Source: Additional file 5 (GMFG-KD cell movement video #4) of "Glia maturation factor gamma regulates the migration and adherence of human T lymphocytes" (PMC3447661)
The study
The authors lower GMFG, a protein related to the actin-depolymerising factor family, with lentiviral shRNA in human T cell lines and in IL-2 dependent T cells from peripheral blood, and test migration, adhesion and integrins.

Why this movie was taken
It is one of four example clips of GMFG knockdown (GMFG-KD) primary human T lymphocytes on a fibronectin-coated surface; a separate clip shows a control cell. Single panel, greyscale, relief-like transmitted-light appearance (the imaging mode for the clips is not stated); no fluorescent marker is described. 122 frames, 72 by 76 pixels. Frame interval, total time and scale are not given, and no clock or scale bar is visible in the first and last frames. Whether the chemokine SDF1 (CXCL12) was present in this clip is not stated. Other cells may enter the small field.

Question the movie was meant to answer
How do the shape and position of a GMFG-KD T cell on fibronectin change over time?

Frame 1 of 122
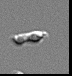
A human T lymphocyte crawls by coupling actin assembly at its front to contraction at its rear. Arp2/3 builds branched actin that pushes out a thin lamellipodium, β1 integrins (mainly α4β1 and α5β1) grip the fibronectin, and myosin II squeezes the cell body and draws in the tail, or uropod, as rear integrins let go. In other work, GMF proteins bind Arp2/3, prune actin branches and restrain new branching, so they help recycle the network. This cell has reduced GMFG, and the movie asks whether it can still coordinate protrusion, adhesion and rear release well enough to change shape and move.

The cell is already elongated rather than round, so it has probably adhered and polarised before filming began. Two thick, rounded regions are joined by a slightly narrower stretch, and one end tapers to a small knob, with a faint thin fringe beside it that may be a flat protrusion. The nucleus probably fills one thick region, but without a marker I cannot say which, nor exclude two cells in contact. The knob could be a leading protrusion or a uropod still stuck to fibronectin; only the direction of movement will tell. A second cell just enters the field.

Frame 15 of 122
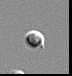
The T cell gives up its elongated shape and pulls into a near-round body, so rear retraction outpaces forward protrusion. The end away from the knob travels furthest inward, while the knob end gives up only a little ground, so the cell's centre shifts modestly toward the knob side. Thin, changing flaps appear beyond that end and are then lost, which suits short-lived lamellipodia better than a stuck uropod. The waist fills in and the two lobes merge into one body, which favours a single cell over two in contact.

Myosin II cortical tension probably drives the rounding as integrin grip on fibronectin weakens, though loss of adhesion alone could also let the cell recoil. Polarity is not wholly gone: a small process now projects from the rounded cell, off the original long axis, and may be a new protrusion or a retraction remnant. Without the control, none of this can be pinned on low GMFG.

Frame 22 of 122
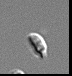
The T cell polarises again: the small process seen at the rounded stage grows into a new front, so it was a protrusion and not a retraction remnant. It first lengthens as a narrow spike while the body stays round. It then broadens into a faint, thin fan, and only after that do the thick contents push into its base, through a brief waist, until the whole cell is elongated along this axis. The opposite end follows only a little, so most of the change is stretching, with a modest shift toward the new front.

This order suggests that actin assembly sets the direction, new integrin contacts on fibronectin probably hold the fan, and myosin-driven contraction then squeezes the cytoplasm and nucleus forward. Pressure-driven outflow could also contribute. A faint fringe beside the front may be another thin lamella. An object sweeps past briefly, but the spike began earlier, so it did not start it. Low GMFG has therefore not abolished protrusion or repolarisation in this cell.

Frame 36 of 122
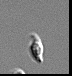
The T cell keeps protruding from its front half, but its opposite end stays anchored, so active shape change yields little net travel. From that fixed end the front swings repeatedly: paired flaps spread to opposite sides, a broad lobe forms on one flank, then a single narrow process extends. The process gives way to a forked front before the cell ends elongated again. Several actin-driven protrusions therefore seem to compete, and none holds long enough to set a stable direction.

The thick body, probably including the nucleus, finishes farther toward the front, while the rear thins into a curved tail that has not let go. Myosin II contraction probably pushes the contents forward while integrins still grip fibronectin behind, though weak rear contraction would look similar. Incomplete rear release now looks like the main limit on displacement. Reduced GMFG could contribute through slower actin-branch turnover or altered adhesion, but this single cell cannot show it.

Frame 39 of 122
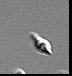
The T cell swings its front and body to a new heading around a rear that still holds, so it turns more than it travels. The front first narrows into a neck with a splayed tip, then forks. Between the last two frames, the fork gives way to a single pointed front on the flank side while the tail tip barely moves. Cell length ends nearly unchanged, which fits pivoting better than further stretching.

The old front must have let go of its site, so its adhesions were probably young and weak, whereas integrins at the tail kept their grip. One prong may have won while the other collapsed, but the jump is too fast to trace. The curved tail straightens into line with the body, as expected if the turn pulls it taut, although rear contraction could add to this. The thin fringe along the flank turns with the cell and may be a lamella, though an optical edge is possible. Another cell edges into view but makes no visible contact.

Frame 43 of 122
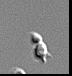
The T cell reloads its thin tail with cytoplasm and then pinches into two lobes, while its tip still holds near the same place on the fibronectin. The pointed front first pulls in and the body shortens as the tail thickens. This probably reflects contraction driving contents backward, reversing the earlier forward push, so a thick rear need not mean the cell is moving that way.

The cell then elongates again on a slightly turned heading and sends out small prongs. By the end a stout process and a thinner one diverge, so front competition continues. A waist appears only after this stretch and deepens quickly. A local actomyosin band could cinch it, or the advancing front could stretch the cell against its held rear; without a myosin or nuclear marker I cannot choose. The lobes stay joined, and since they arose from one continuous body, they are not two cells in contact. The front gains a little ground, but the rear has not released.

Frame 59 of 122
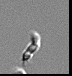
The T cell swings its front to the opposite flank while its rear keeps nearly the same hold on the fibronectin, so it explores again without real travel. The deep waist fills in early, so that pinch was reversible. A faint fan then spreads at the tip and the thick contents move toward it, but this front does not last. Protrusions next alternate between flanks: a short process on one side, a broad curved lobe on the other as a neck re-forms, then a spike back on the first side as the lobe is withdrawn.

A long, narrow process soon reaches out on that spike's side, and within one frame the thick contents have pushed into it, leaving a bend between the new front and the old rear. This repeats the earlier spike-led repolarisation, although I cannot say that the first spike and the later process are the same structure. Local actin assembly probably chooses the direction and contraction drives the contents after it. Fronts keep forming, so persistence and rear release look limiting here. The thin leading process now points toward the neighbour, but contact is not clear.

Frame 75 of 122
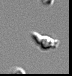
The T cell drops one front after another and finally extends across its old rear site, so its centre travels although its hold probably does not. The front facing the neighbour is lost within one frame: the cell is straight again on its earlier heading, lengthens there and spreads a faint fan. This front fails too, leaving a thin process toward the neighbour's side and a faint fan as the body contracts. Contents then fill the region of the old rear knob, making two lobes on a new axis.

The end over the old rear keeps its edge in place while the opposite end extends, withdraws and swings away from the neighbour, so the former tail probably serves as anchor. In the last few frames the extended end draws in, the body rounds against the anchor, and a splayed tip opens on the far side. The cell's centre moves by about half a cell length, but the tapered tail now lies where the rear was held before. Myosin II tension probably released the failed end, and full rear release is not needed to explain the shift.

The still neighbour excludes a field shift. A new cell passes quickly in the same direction, so flow could have helped, though the shape suits crawling.

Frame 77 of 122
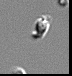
The T cell abandons the front it had just extended and builds a new one at a steep angle to it, so the burst of movement stalls into another pivot. The splayed tip collapses first and the body recoils into a near-round shape against the tail knob, which barely moves. One frame later, the cell is elongated again and a faint, notched fan extends beyond the thick body on the new side.

The fan is probably a fresh actin-driven lamellipodium. Fan and body appear on the new side in the same step, so I cannot say which led. Myosin II contraction probably outpulled young front adhesions, while integrins at the knob kept their hold on fibronectin. The knob still lies over the old rear site, so the cell has moved its front around a lasting contact instead of carrying its tail along.

The passing cell keeps its course while this body first recoils the opposite way and then turns, which weakens flow as the driver here. Low GMFG leaves repolarisation quick in this cell, but directional persistence looks poor.

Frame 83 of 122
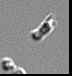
The T cell settles its competing fronts by swinging the body between them, so it turns again around a tail that stays anchored. It first lengthens away from the knob, with its tip beside the earlier fan rather than straight through it, and the front then broadens. A side lobe buds at a steep angle and the front splits into a thin spike and a thicker prong. As this prong widens and gains a faint fan, the body tilts toward it and straightens, leaving a slender process and a blunt lobe side by side at the front.

Unlike the earlier, untraceable fork, this turn looks gradual. Probably the wider lamellipodium gained more integrin grip and pulled harder, while contraction realigned the contents. The knob swells into a rounded rear lobe, suggesting that cytoplasm is partly trapped or flowing back behind a weak waist. Protrusion remains vigorous, but rear release again fails to follow. Elsewhere, a new cell arrives and appears to touch the still neighbour.

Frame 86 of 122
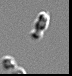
The T cell turns yet again around its anchored tail, but this time it loads the new front with cytoplasm and drains the rear. The slender process and blunt lobe first pull back into a single tapered tip. The front then swings toward the slender process's side and past its old line, so the earlier win for the wider prong was only temporary. A forked tip appears during the turn and fills in to a broad, rounded front.

The thick body, probably with the nucleus, advances behind this front, while the rear lobe shrinks and the waist narrows. Myosin II contraction at the rear probably drives cytoplasm forward, and actin assembly with fresh integrin grip may hold the front open; pressure alone could also round it. The rear's outer edge draws in only slightly, so most of its hold on fibronectin, probably through integrins, persists. Emptying the tail could prepare its release, but the cell has also refilled its tail before. The neighbouring pair barely changes.

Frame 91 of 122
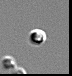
The T cell gives up its new front and collapses onto its anchored tail, so emptying the rear did not lead to its release. The broad front recoils first and fast: the cell shortens within one frame, and by the next the waist has filled and the two lobes have merged into an oval. A faint wisp stays briefly where the front had been, probably a last lamella or retraction fibre. Rounding then slows as the remaining corners smooth out, leaving a nearly spherical body over the old rear site and slightly beyond it.

Myosin II cortical tension probably outpulled the weak front adhesions, while rear integrins held. Failing actin support at the front would give a similar recoil. The stronger relief fits a taller, steeper-sided cell. A faint rim past the former rear may be a thin lamella, though an optical halo is possible. The neighbouring pair stays still, so the field did not shift. With its polarity largely lost, the cell gains no ground from that front.

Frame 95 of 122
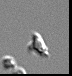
The T cell breaks symmetry again and repolarises quickly from the round state, so losing its fronts does not exhaust its protrusive machinery. A corner first sharpens on the body, then a thin process with a faint splayed tip projects from it, and one frame later the thick contents have pushed into its base. This repeats the earlier spike-first order and fits actin assembly choosing the site before contraction, or pressure, drives cytoplasm in.

The process then swings toward the flank and shortens into a stout tip. Meanwhile a thin sheet spreads along that flank and ends as a distinct flap facing the neighbours. It grows on the side of the earlier faint rim, which makes a lamella there more likely than a halo alone. Two fronts therefore compete again, and the sheet's integrin grip may help turn the body.

The opposite end narrows but shifts little, so most of the body's advance is stretching and pivoting, without clear rear release.

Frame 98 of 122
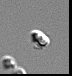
The T cell loses both competing fronts and contracts back toward its still-held rear, so neither the stout tip nor the flank sheet becomes a lasting direction. The tip pulls in within one frame. The flap facing the neighbours shrinks at the same time and is nearly gone one frame later, leaving a compact oval whose axis has turned slightly further toward the flap's side. The body then swings its former front end away from the neighbours by about 30 degrees and shortens further, while the opposite end broadens almost in place, probably filling with returning cytoplasm.

Myosin II contraction probably outpulled young front adhesions, although falling actin assembly could withdraw both fronts too. The final turn uncovers a thin, curved sheet on the neighbour-facing flank. It lies where thick body had just been, so it may be a lamella still gripping fibronectin as the contents recoil, or a newly forming one. If the flap pulled on the body at all, its effect was small and brief. The cell again gains little ground.

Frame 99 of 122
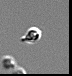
The T cell pulls in its former front and collapses onto its held end while it sends out a new process, so its quick shift is another recoil and not a release of the rear. In a single frame, the end that had just swung away from the neighbours draws in and the body rounds up over the rear site, where the outer edge moves only slightly. A narrow process with a thickened tip projects from this side, past the previous outline. The process is therefore new growth and not a retraction remnant. The body's centre moves about a third of a cell length toward it.

Myosin II tension probably broke the remaining front adhesions, while actin assembly, or contraction-driven outflow, extended the process. Both appear in the same step, so I cannot order them. The neighbours stay still, which excludes a field shift. The thin flank sheet shifts with the body, so it was probably not a fixed, gripping remnant as I suggested; a mobile lamella or an optical edge fits better.

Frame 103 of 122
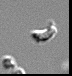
The T cell reverses its polarity, so the newest process fails and the side that had just recoiled becomes the front. The process pulls in within one frame, leaving an oval. A thick, rounded lobe then bulges from the opposite side while the old process side narrows to a small knob behind a neck. The lobe carries the contents forward, and only after that does a faint fan show beyond it.

This reverses the earlier spike-first order and suggests that contraction-driven pressure, perhaps at a weakened cortex, opened this front before actin assembly spread it; a brief thin sheet could have been missed between frames. The process side draws in as the front advances, and the body's centre more than undoes its last shift. This trailing side retreats only as far as the long-held rear site, where it stalls, so the failed process let go but the older contact probably did not. The front then bends into a narrower, faint tip, curving the cell: steering has resumed. The neighbours stay still. Contraction and protrusion can work together at low GMFG here, but direction does not persist.

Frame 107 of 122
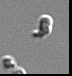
The T cell turns its bent tip into a full front and moves most of its contents into it, while its rear knob keeps its place, so steering ends as another pivot around an anchored tail. The faint tip first broadens into a thin fan with the body folded sharply behind it. The fan then gives way to a thick, rounded lobe joined to the rear by a narrower stretch. Within one more frame the front lengthens, the waist fills and the rear drains to a small knob.

Here the thin sheet comes before the thick contents, so actin assembly probably chose the heading, unlike the pressure-like bulge just before. Myosin II contraction probably drove the cytoplasm, and perhaps the nucleus, through the waist; no marker shows which. The front then shortens slightly as the base widens, leaving the tail nearly at right angles to the body. Integrins at the knob probably still grip fibronectin, so a well-filled front is not enough to free the rear, and low GMFG has not stopped this transfer of contents.

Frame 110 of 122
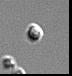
The T cell abandons another loaded front and collapses onto its held tail, repeating the earlier failure in which a filled front did not become a lasting one. The flank opposite the tail recoils most in the first frame while the tip shortens more steadily, and the small knob swells almost in place into a rounded lobe, so cytoplasm probably flows back into the tail. The waist then fills and the lobes merge into an oval, then a near-round body over the old rear site. Myosin II cortical tension probably outpulled the front adhesions while the knob's integrins held; failing actin assembly in front would look similar.

The last step is more than recoil: all sides shift together by about a quarter of a cell diameter, past the old tail and toward the still neighbours. Some grip must therefore have yielded. A faint margin on the advancing side may be a new lamella pulling, but passive drift or an optical edge is possible.

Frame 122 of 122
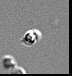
The T cell ends the movie still probing in several directions, gaining only modest ground. From the round state it sends out a small spike on one side, which vanishes as the neighbour-facing margin broadens. Thin processes then project from several sides at once, so no single front dominates. They give way to a faint fan toward the neighbours, and the body next elongates on that general side behind a narrow process. Local actin assembly probably opens these competing sites. The fan strengthens the case that the earlier margin was a lamella.

The cell finally contracts into a compact, steep-sided mass about a quarter to a third of a cell diameter nearer the neighbours, leaving a lower-relief crescent behind it and a thin, pointed margin ahead. The crescent could be a spread sheet still gripping fibronectin or a shallow trailing lobe; myosin II probably gathered the contents. The neighbours stay still.

Across the clip, this GMFG-KD cell protrudes and repolarises again and again but holds no lasting direction, and some part of it covers the same small patch of surface in every frame. A lasting contact there probably keeps it in place. Whether low GMFG causes that needs control cells.

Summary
A T cell crawls when actin assembly pushes out a front, integrins grip fibronectin, and myosin II contraction moves the contents forward and frees the rear. This GMFG-KD cell protrudes, repolarises and contracts vigorously, but it stays over one site. Times are frame numbers, because no interval is given.

The cell starts elongated (1), rounds up (by 15) and repolarises behind a spike that broadens into a fan (by 22). It then swings competing fronts around a held rear (22–59), pinching reversibly into two lobes (43). It switches back to its earlier heading (60–61), collapses and extends on a new axis (62–72). Its centre then moves about half a cell length as a front opens across the old rear site (by 75). It pivots again (77–86) and collapses onto its tail (91). New fronts form and fail (95–98). The former front recoils as a new process appears (99), and polarity then reverses (by 103). Another filled front collapses by 110. The cell ends compact after probing several directions (122). Myosin and integrin roles are inferred, since neither was labelled.

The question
The movie answers the descriptive question clearly for this cell. Shape alternates between elongated, forked or two-lobed, and rounded (1, 15, 43, 83, 91, 122), and protrusion never stops for long. The centre moves no further from its start than about one rounded cell diameter (82) and ends only a tenth of a diameter away. Its frame-to-frame movements add up to roughly 14 diameters, so nearly all of the movement cancels. The shifts at 75, 99, 103 and 110 all leave the cell over its old site.

The movie alone does not show whether low GMFG causes this. In the study's control clip, one cell crosses about ten cell diameters in 151 frames and does not stay on any patch. The other three GMFG-KD clips show cells that keep covering one patch for nearly all frames. That contrast fits poor net travel with low GMFG, but the examples were chosen, only one control is shown, and the frame interval, scale and chemokine condition are not given. Speed cannot be calculated.

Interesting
1. Some part of the cell covers the same small patch in all 122 frames, and in eight frames measured from 43 to 107 the tail tip stays within about a third of a cell diameter. One lasting contact could tether the cell while its fronts swing around it; a sticky spot on the coating could do the same. Confidence: high for the position, low for the cause. Test: image active β1 integrin and talin by TIRF in control, knockdown and rescued cells, and compare uniform with patterned fibronectin.

2. Fronts open in two ways: a thin spike or sheet precedes the contents (15–22, 58–59, 91–95, 103–107), but a thick lobe precedes the visible fan at 100–102. The cell may switch between actin-led and pressure-led protrusion. Confidence: moderate for the order, low for the mechanism. Test: film LifeAct and a membrane marker faster, with Arp2/3 or myosin II inhibition.

3. Filled fronts collapse and contents return to the tail (39–43, 61–63, 86–91, 107–110). Weak front adhesion or failing actin support could explain this. Confidence: high for the collapse, low for the cause. Test: track nucleus, paxillin and myosin in control, knockdown and rescued cells.

